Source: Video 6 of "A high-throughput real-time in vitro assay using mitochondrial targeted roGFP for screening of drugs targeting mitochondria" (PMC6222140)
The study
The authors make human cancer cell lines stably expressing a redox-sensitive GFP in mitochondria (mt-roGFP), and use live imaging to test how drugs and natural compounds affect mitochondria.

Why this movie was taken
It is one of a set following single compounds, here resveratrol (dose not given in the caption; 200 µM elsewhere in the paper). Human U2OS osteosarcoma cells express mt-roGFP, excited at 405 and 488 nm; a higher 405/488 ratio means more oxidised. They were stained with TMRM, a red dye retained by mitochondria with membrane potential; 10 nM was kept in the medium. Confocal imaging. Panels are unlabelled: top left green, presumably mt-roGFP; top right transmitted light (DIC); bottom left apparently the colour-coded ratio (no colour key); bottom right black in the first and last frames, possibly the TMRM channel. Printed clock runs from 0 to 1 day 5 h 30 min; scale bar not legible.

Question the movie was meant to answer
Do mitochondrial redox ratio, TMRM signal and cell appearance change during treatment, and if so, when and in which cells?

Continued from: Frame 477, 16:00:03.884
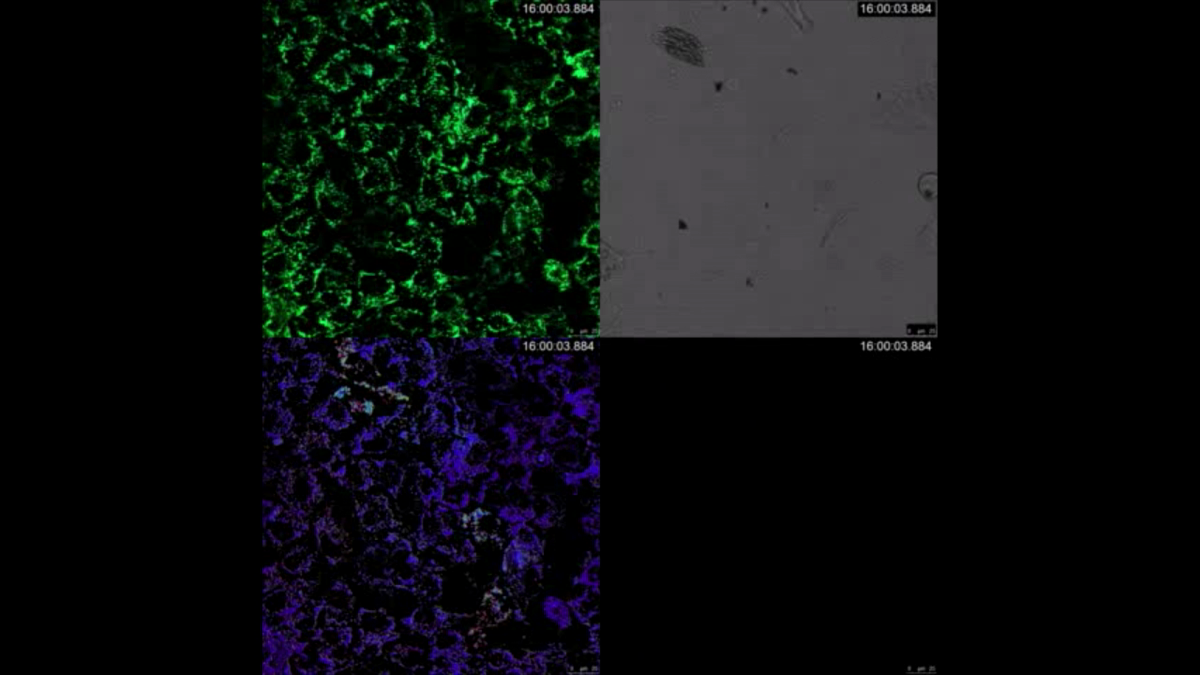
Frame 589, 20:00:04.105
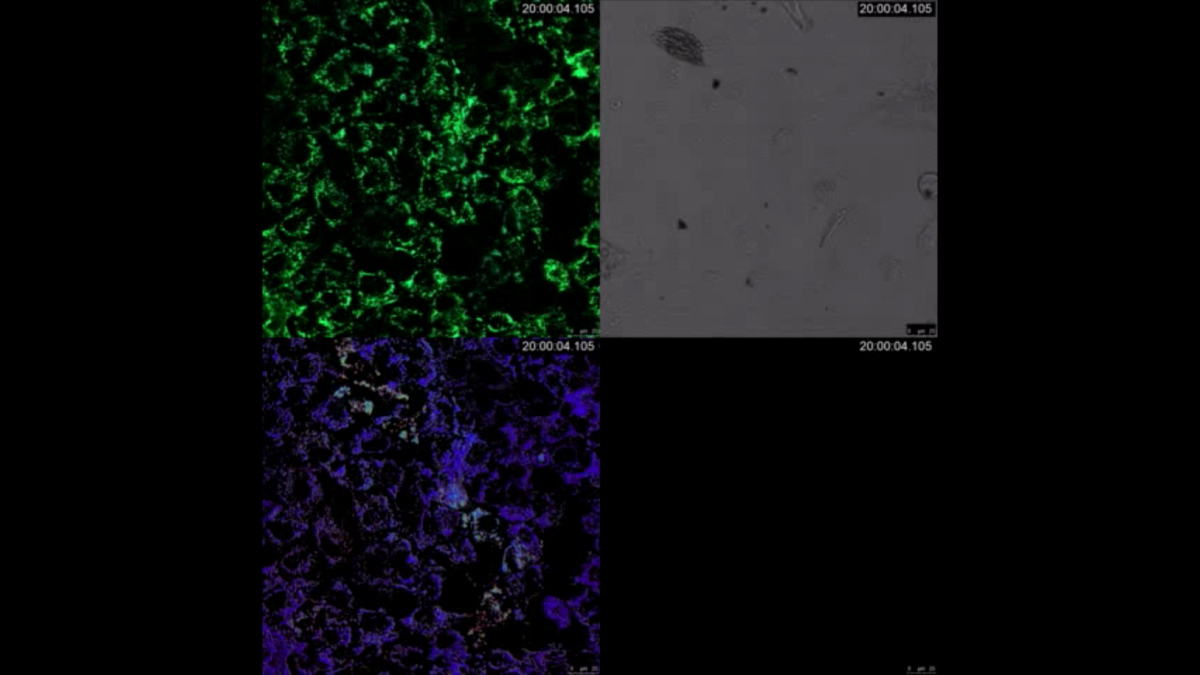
Cells now lose mitochondrial redox control, or their sensor, more often: three more sites join the fourth cell within four hours. A group of high-ratio granules appears between 16 and 16 h 30 min beside the first patch and persists. A cell on the far side of the layer, near its lower edge, switches between 17 h and 17 h 30 min; its 405 and 488 nm signals both fall by about a third, so sensor loss is prominent there. The fourth cell's roGFP ratio climbs until about 17 h 30 min, its 488 nm signal falling while 405 nm holds.

The third new site, next to the second affected cell, behaves differently. From 17 h a diffuse sensor signal fills the space of its dark nucleus, reaching about four times its former level by 18 h 30 min as the threads fade, and by 20 h the ratio is raised. Matrix sensor leaking from ruptured mitochondria into the cytosol and nucleus could do this, although rounding up or a cell moving into the focal plane could look similar.

Some of these switches lie near earlier ones, but one is remote and many adjoining cells stay low, so individual thresholds still explain more than spread. None recovers. The striated object keeps darkening gradually, the rounded object persists, and TMRM remains absent.

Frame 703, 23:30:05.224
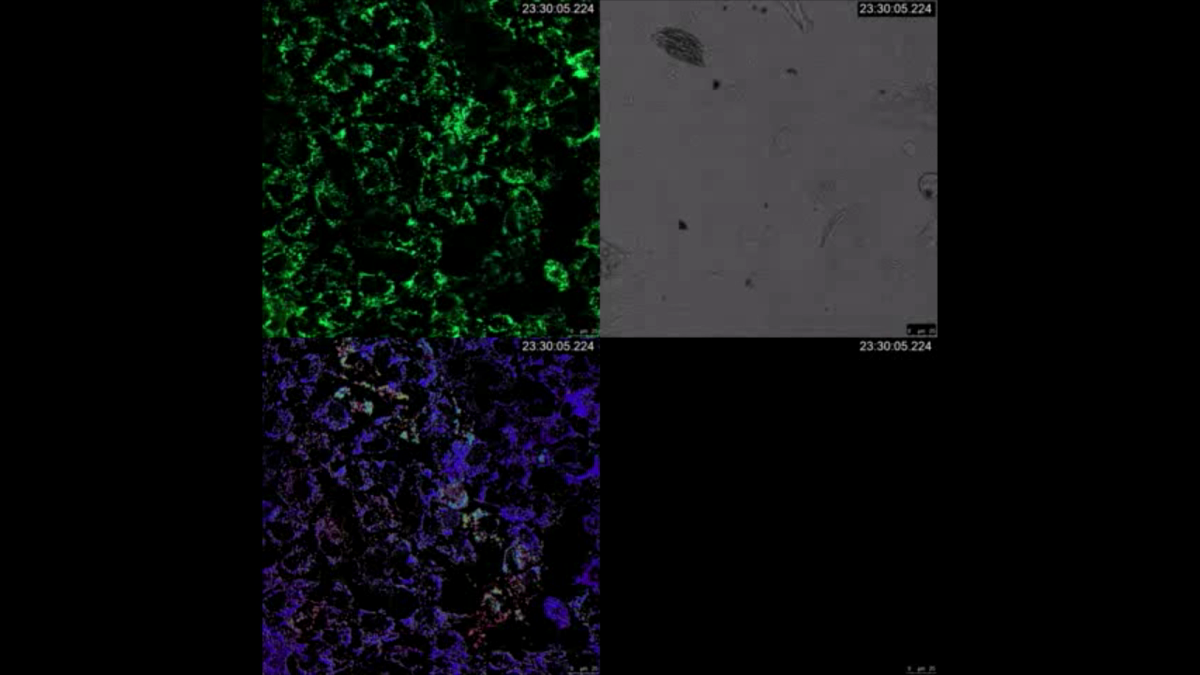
Several cells pass to late stages of damage, and the ratio rise spreads. The hazy cell climbs further up the roGFP scale to 21 h, then loses nearly half of the diffuse signal over its nucleus in one step by 21 h 30 min, leaving a dim, high-ratio remnant. Released sensor escaping through a ruptured plasma membrane would explain this, but the cell leaving the focal plane could too. Between 21 h 30 min and 22 h 30 min, a cell lying between the first patch and the bright cell switches; its chain of mitochondria rises sharply in ratio while both sensor signals fall by more than a third. The high-ratio granules at the bright cell's edge appear with it and probably belong to, or border, this neighbour, because the rest of the bright cell stays low. A cell at the field edge beyond the third site rises by 22 h.

From 22 h 30 min a smooth, pale, round body appears near the rounded object and enlarges, as a swelling bleb would.

The weakly labelled half of the layer also moves upward, and about two fifths of the labelled area passes mid-scale by 23 h 30 min, against a quarter at 20 h. Brighter mitochondria stay low and immobile. No affected cell recovers, the striated object persists, and TMRM remains absent.

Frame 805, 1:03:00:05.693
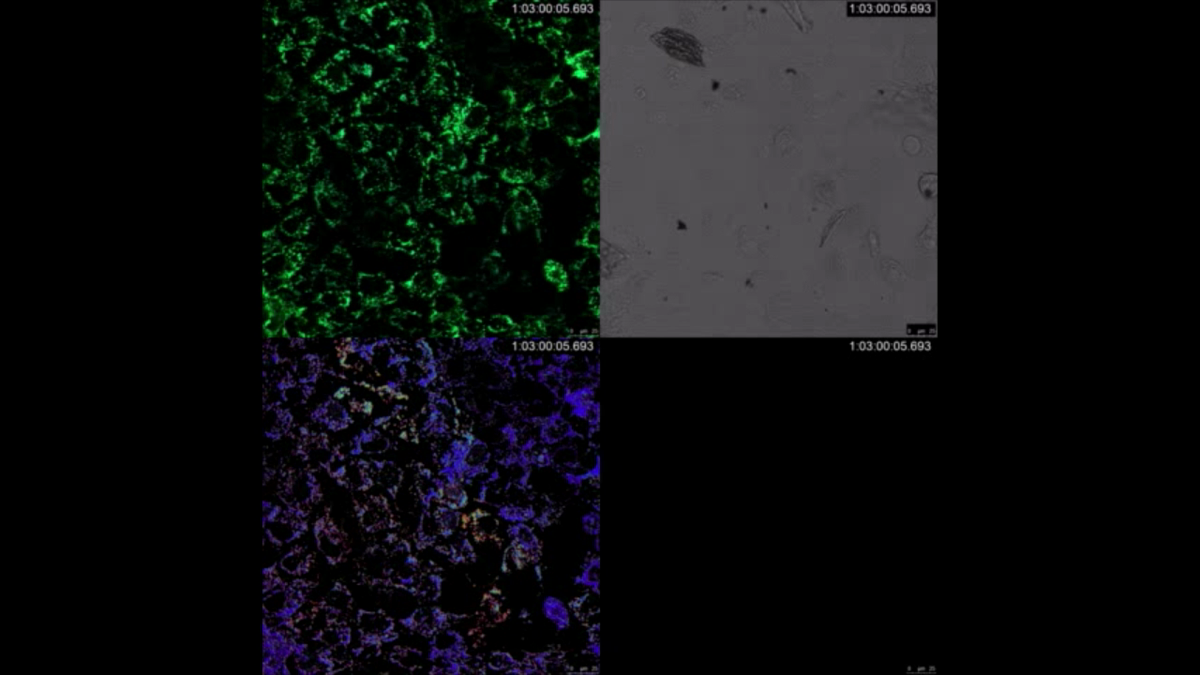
The rise in roGFP ratio broadens from single cells to much of the weakly labelled half of the layer. Most of this shift comes early, between 23 h 30 min and 24 h 30 min, when the share of labelled area above mid-scale grows from about two fifths to one half, and it is still there, with fluctuations, at 27 h. One cell in that half loses its distinct granules and looks hazy. Reducing reserves may be running low in more cells, but mt-roGFP is dimming as well, so bleaching, sensor loss or autofluorescence could produce the same drift; brighter cells on the opposite side move only slightly and stay low.

The second affected cell moves higher by 24 h and then fluctuates, so a step in the last half hour means little. The granules at the bright cell's edge stay high without the rest switching. Most of the specks around the third cell at 23 h 30 min have gone by 24 h 30 min, so they were probably noise.

Cell surfaces are changing. The pale round body near the rounded object grows to roughly 15 µm, like a swelling bleb, and from about 24 h 30 min a new elongated body sharpens beside the fourth affected cell. These suggest late membrane damage, or, for the elongated body, more compound crystals. Mitochondria still barely move, the striated and rounded objects persist, and TMRM remains absent.

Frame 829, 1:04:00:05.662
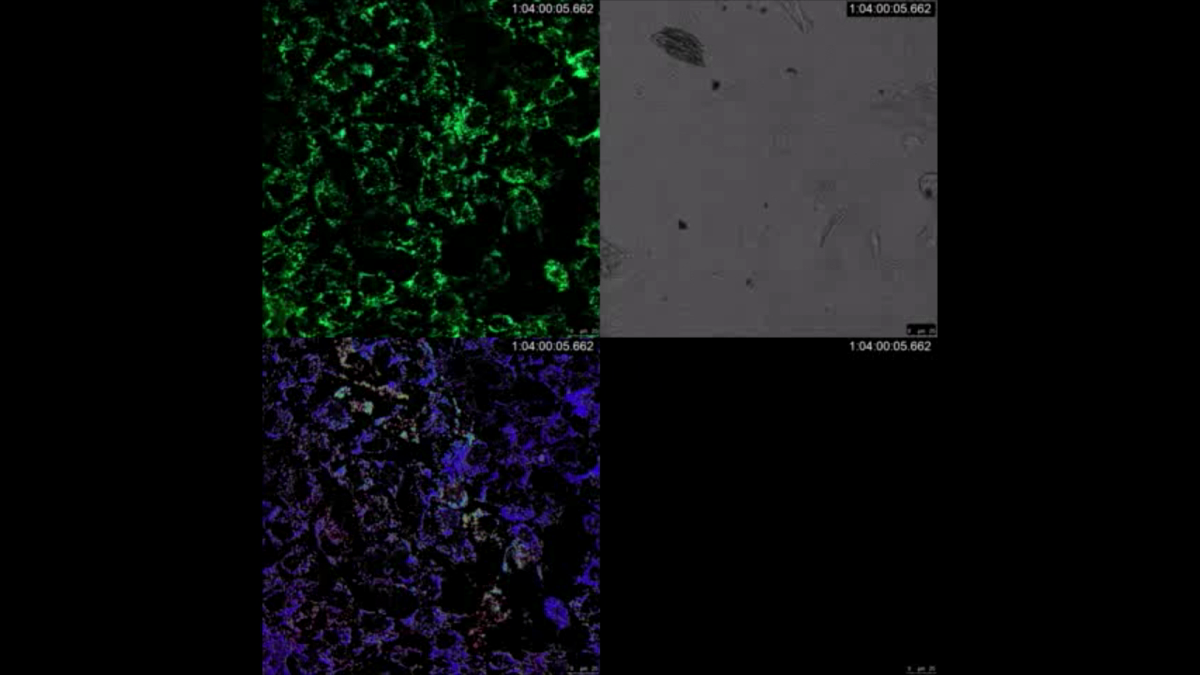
The broad rise pauses and partly reverses: the roGFP ratio falls slightly across the layer, mostly between 27 h 30 min and 28 h. Many weakly labelled granules in the half around the first patch step back, and the second and third affected cells step down while remaining above their neighbours. Renewed glutathione reduction by NADPH could lower the ratio, but cells that oxidised hours apart would be unlikely to recover together, and mt-roGFP does not clearly brighten. A shared shift in focus, excitation or video compression is more likely.

The reversal is only partial. About half the labelled area remains above mid-scale, compared with just over a third at 23 h, so the underlying drift remains even though its hour-to-hour steps are unreliable. The hazy, weakly labelled cell in the drifting half keeps some raised-ratio granules.

The elongated body beside the fourth affected cell continues to sharpen and the pale round body persists, so morphological damage or crystal growth goes on while the ratio steps down. The bright cells stay low, mitochondria barely move, the striated and rounded objects persist, and TMRM remains absent.

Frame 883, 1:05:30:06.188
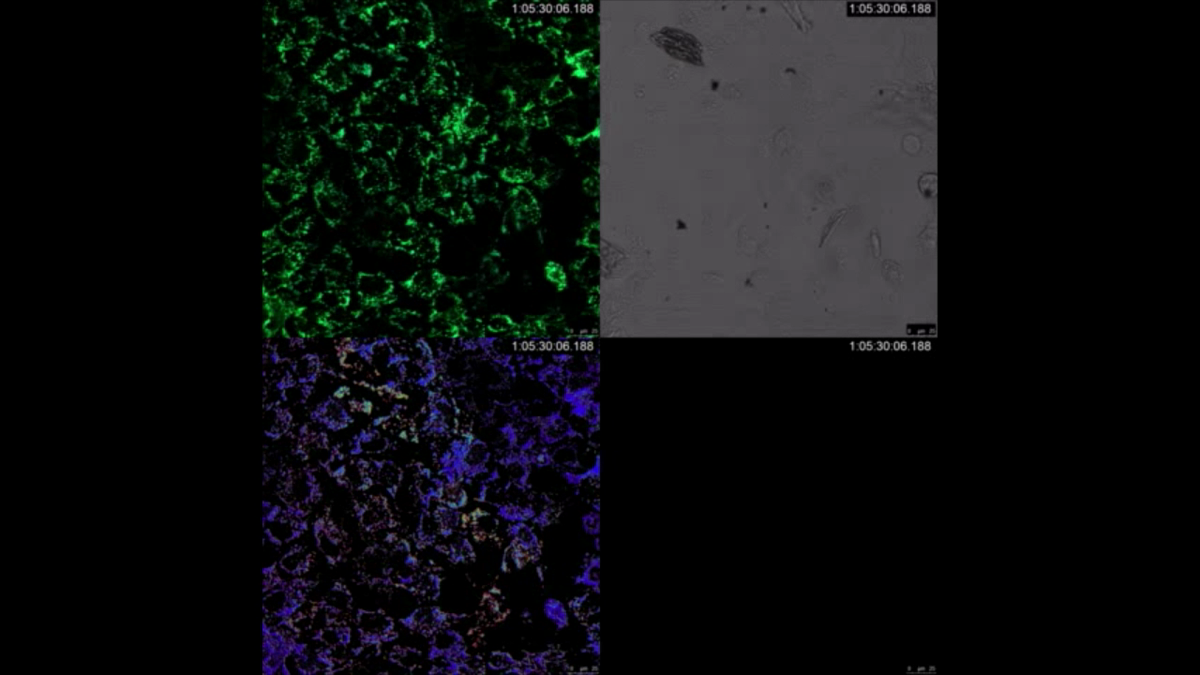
No further cell clearly loses redox control in the final 90 minutes, and the affected cells hold raised roGFP ratios without recovering. The second affected cell again appears to climb, and weakly labelled mitochondria around it and across the half containing the first patch look more mixed. Much of this change, however, occurs while the clock stands at 1 d 5 h 30 min, so it is compression rather than oxidation. The hazy cell in that half also resolves into separate mixed-ratio granules at the same time point, so swelling or leakage there is weakly supported.

Two results are firmer. Scattered cells switched one by one and stayed high, probably where NADPH or glutathione reserves failed, with sensor loss adding to the ratio in the later ones. A slower rise also lifted about half of the labelled area above mid-scale, mainly in weakly labelled cells, where bleaching or background could contribute. Brighter mitochondria stay low-ratio and perinuclear.

The layer does not visibly detach, but several bodies are now outlined: the striated object, two elongated ones, the pale round body, and an oval outline that fits the compact, low-ratio cell. Mitochondria remain in the positions they held at the start. Without TMRM signal at any time, the movie cannot show whether membrane potential fell with oxidation or was already lost.

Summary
Mt-roGFP reports the balance between oxidants and glutathione/NADPH-driven reduction in the mitochondrial matrix. At 0 h nearly all these U2OS cells had low, presumably reduced ratios, apart from small clusters beside one nucleus. A cell at the field edge rose by 30 min to 1 h, its neighbour by 1 h 30 min, another cell by 2 h and another by 5 h, most within about half an hour. After about ten hours without an abrupt switch, a further cell rose from 15 h 30 min, and more sites followed between 16 and 22 h 30 min, some near earlier ones and one remote. None clearly recovered. In two early cells the 488 nm signal fell while 405 nm rose slightly, which supports real oxidation. In two later ones both signals fell, so sensor loss contributes. This suggests that reducing reserves fail cell by cell.

A second, slower change is larger in area. The labelled area above mid-scale grew from about 2% at 0 h to roughly half at the end, mainly in weakly labelled cells, with steps near 12 h and 23 to 24 h 30 min. Meanwhile the 488 nm signal fell by about a third and 405 nm by about an eighth, so mild oxidation, bleaching and background cannot be separated. The layer did not visibly detach.

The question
The movie answers partly. The redox ratio rises in scattered cells early (30 min to 5 h) and late (from 15 h 30 min), and more diffusely over many hours. The 7 h 30 min and 10 h frames show the early patches, and the 23 h 30 min frame the added sites.

Cell appearance changes locally: one cell becomes granular at 2 h as it switches, a striated object darkens throughout, and a swelling round body and new elongated body appear after 22 h. One late cell fills with diffuse sensor at 17 to 21 h and then dims abruptly, perhaps mitochondrial and then plasma-membrane rupture.

No TMRM signal appears at any time, although the camptothecin and staurosporine movies show it from their first frames (the EGCG movie is nearly black too). Potential may have been lost before imaging, or the dye or display may differ. With no untreated control or known addition time, these changes cannot be attributed to resveratrol.

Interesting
1. The striated object enclosed by the first high-ratio patch is faint at 0 h and darkens steadily, and a thinner elongated object near the other early sites gains contrast too. They may be compound crystals, since resveratrol is poorly soluble in water (PMC3506282), and could stress nearby cells, or they may be degenerating cells. Confidence is low. Test with cell-free medium, sensor-free cells, polarised light and DTT, which should lower a genuine roGFP ratio.

2. One bright cell near the field edge, ring-like around its nucleus until at least 7 h 30 min, compacts mostly after 20 h, losing about a third of its labelled area by the end while keeping a low ratio. Mitochondria may cluster without oxidising, perhaps as the cell contracts. Compaction is fairly certain, its cause is not. Test with z-stacks plus membrane and caspase markers.

3. The layer is motionless from the first half hour. Mitochondria keep their positions for 29 h, whereas in the EGCG and staurosporine movies they rearrange within half an hour, and under camptothecin they become this still only after about 14 h, as TMRM disappears. With TMRM absent, this layer may already have been de-energised, arrested or dead. In macrophages, 100 µM resveratrol for 24 h lowered ATP by 58%, and 30 µM or more lowered membrane potential (PMC3543277). Immobility is near certain, its cause is not. Test with vehicle controls imaged before addition, an ATP sensor and a viability dye.

